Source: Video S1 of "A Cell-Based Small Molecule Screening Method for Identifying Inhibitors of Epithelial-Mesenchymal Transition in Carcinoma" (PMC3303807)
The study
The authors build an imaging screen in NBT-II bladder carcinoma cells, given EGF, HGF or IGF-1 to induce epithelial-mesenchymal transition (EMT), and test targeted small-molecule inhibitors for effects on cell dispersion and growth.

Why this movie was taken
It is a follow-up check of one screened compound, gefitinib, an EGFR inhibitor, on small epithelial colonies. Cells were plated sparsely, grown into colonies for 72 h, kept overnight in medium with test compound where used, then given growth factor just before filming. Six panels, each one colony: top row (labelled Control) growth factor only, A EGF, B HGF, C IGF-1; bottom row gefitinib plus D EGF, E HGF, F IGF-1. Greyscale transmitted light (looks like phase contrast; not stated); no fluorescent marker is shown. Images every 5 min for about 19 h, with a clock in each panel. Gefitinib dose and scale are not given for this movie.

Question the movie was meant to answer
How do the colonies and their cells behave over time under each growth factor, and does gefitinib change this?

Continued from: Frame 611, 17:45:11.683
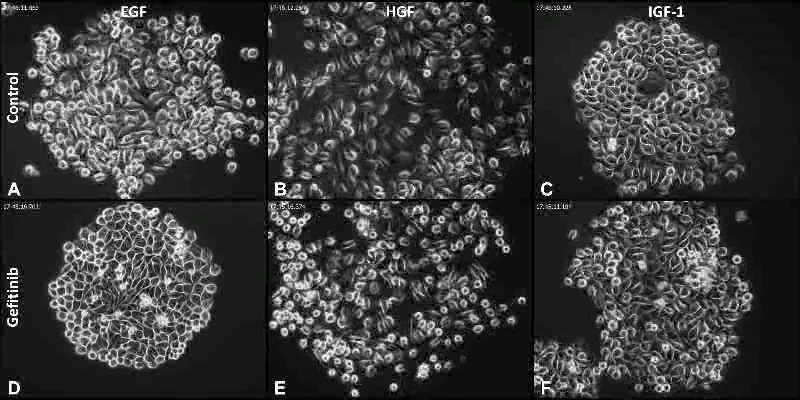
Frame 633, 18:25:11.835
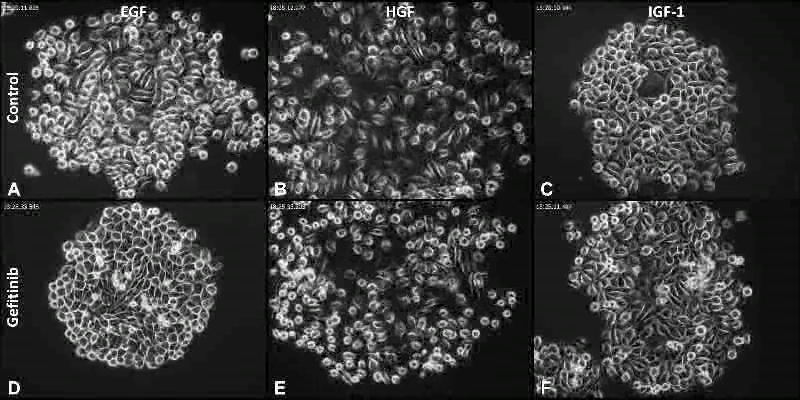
The gefitinib-HGF cells keep turning over their crowded and empty areas, so weak contacts without EGFR kinase activity remain the likeliest explanation. Cells move into the upper gap by about 18.1 h, but a larger gap opens just below it from about 18.25 h, beside the still-crowded flank. Most of the loose string on the opposite flank is drawn back, and the loose cells below gather into a rounder lower rim. HGF control cells likewise break up their lower cluster by about 18 h, first into aligned spindles and then a more even spread, with a sparse band still inside.

In the EGF control, the loosened upper-flank group rejoins the rim, while slim cells line up in the interior and the lower point and bridge persist. The gefitinib-EGF sheet keeps its polygonal rim and slender centre.

IGF-1 control cells lose their side-by-side array along the lower rim but stay cohesive around the oval patch. With gefitinib, IGF-1 cells stay in contact with the second colony below the flank indentation, and the long-lived bright pile persists, which again argues against brief mitoses.

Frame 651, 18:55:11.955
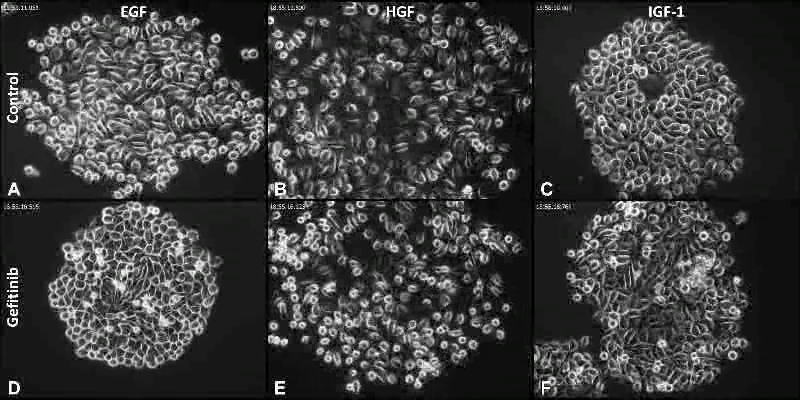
As the 19 h recording nears its end, HGF control cells stand singly, spread across the whole field and beyond its borders, so they have lost their colony packing. The gefitinib-HGF cells are also widely separated, though open space takes up a smaller share of the colony. Single rounded cells and short spindles enter its large upper gap from about 18.6 h, leaving a smaller opening beside the crowded flank, while a few cells slip just below the lower rim by about 18.75 h. MET probably keeps contacts weak without needing EGFR kinase activity.

EGF control cells blunt the lower point, leaving a few at its tip, and fill in around the bridge base, with slim cells still loosely packed inside. The gefitinib-EGF colony has kept its polygonal rim and slow movement throughout, with a slender-celled centre, so gefitinib's clearest effect is against EGF.

IGF-1 control cells round out the lower rim and stay tightly tiled around the oval patch in a colony about twice its starting area, which suggests growth and spreading without loss of contact. With gefitinib, IGF-1 cells line up as spindles in the upper interior, and the bright pile persists; they remain motile and cohesive, now abutting the second colony.

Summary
NBT-II cells hold together through junctions, and growth factor receptors can weaken those contacts while driving crawling. All six colonies began cohesive, though the EGF control had many bright rounded cells and the gefitinib-HGF and gefitinib-IGF-1 colonies were already irregular. HGF control cells loosened from about 3.5 h, became spindles by 7 h and outgrew the field from 6 to 7 h. Local openings refilled, but open space rose from about 5% at 9 h to about 15% at 12 h and 20 to 30% after 17 h, leaving separate cells. EGF control cells loosened more slowly, with detachments and recaptures, ending as a broad, loose group with 4 to 8% open space. IGF-1 control cells moved fast from the start and strayed briefly, but stayed tiled while their colony about doubled in area, probably partly by division. With gefitinib, the EGF colony grew only 10 to 20% in area, crawled far more slowly than any other colony and kept a tight round rim, although central cells became slender from about 5 h. Gefitinib-HGF cells separated widely, with about half the open space of the control at the end. Gefitinib-IGF-1 cells remained motile and joined, and met a second colony that had entered their field from about 6 h.

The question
The movie answers partly. The EGF contrast is clear in both cohesion and movement: with gefitinib the cell pattern persists over 15 minutes (correlation 0.7 to 0.8), while the EGF control has rearranged (0.3 falling to 0.1), as expected if EGFR kinase is blocked. HGF causes the strongest dispersal, and gefitinib does not prevent it, so MET probably acts without EGFR kinase. In a companion movie a MET inhibitor kept an HGF colony tight and slow without stopping EGF-driven spreading; in lung cancer cells HGF restored ERK and Akt phosphorylation despite gefitinib [PMC4941313]. The smaller openings with gefitinib could mean a partial effect or colony variation. IGF-1 drives movement and expansion without clear scattering, and gefitinib does not slow it; in a companion movie an IGF-1R inhibitor did give a slow, tight colony. One colony per condition, unequal starts, cropping, and no unstimulated or gefitinib-only colony limit the conclusion.

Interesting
1. Gefitinib-EGF cells near the centre become slender and converge on one spot from about 5 h and remain so to the end, while the rim stays tight. Crowding, local pulling or residual signalling could cause this. I am confident of the shape, not the cause. Test with cell counts, a proliferation block and phospho-EGFR/ERK staining.

2. IGF-1 control cells surround a smooth dark patch that appears near the upper flank at about 11.3 h, narrows to a slit near 16 h and rounds up again by 17.2 h. It may be a gap, a flat cell or an early lumen-like space. Its persistence is fairly certain, its identity is not. Test with membrane and nuclear labels, ZO-1 staining and confocal sections.

3. HGF-treated cells repeatedly open and refill sparse areas, with or without gefitinib, and line up in temporary streams, while the total open space climbs. Short-lived adhesions may allow collective flow before escape. I am moderately sure. Test by tracking nuclei with E-cadherin-GFP, with and without a MET inhibitor.

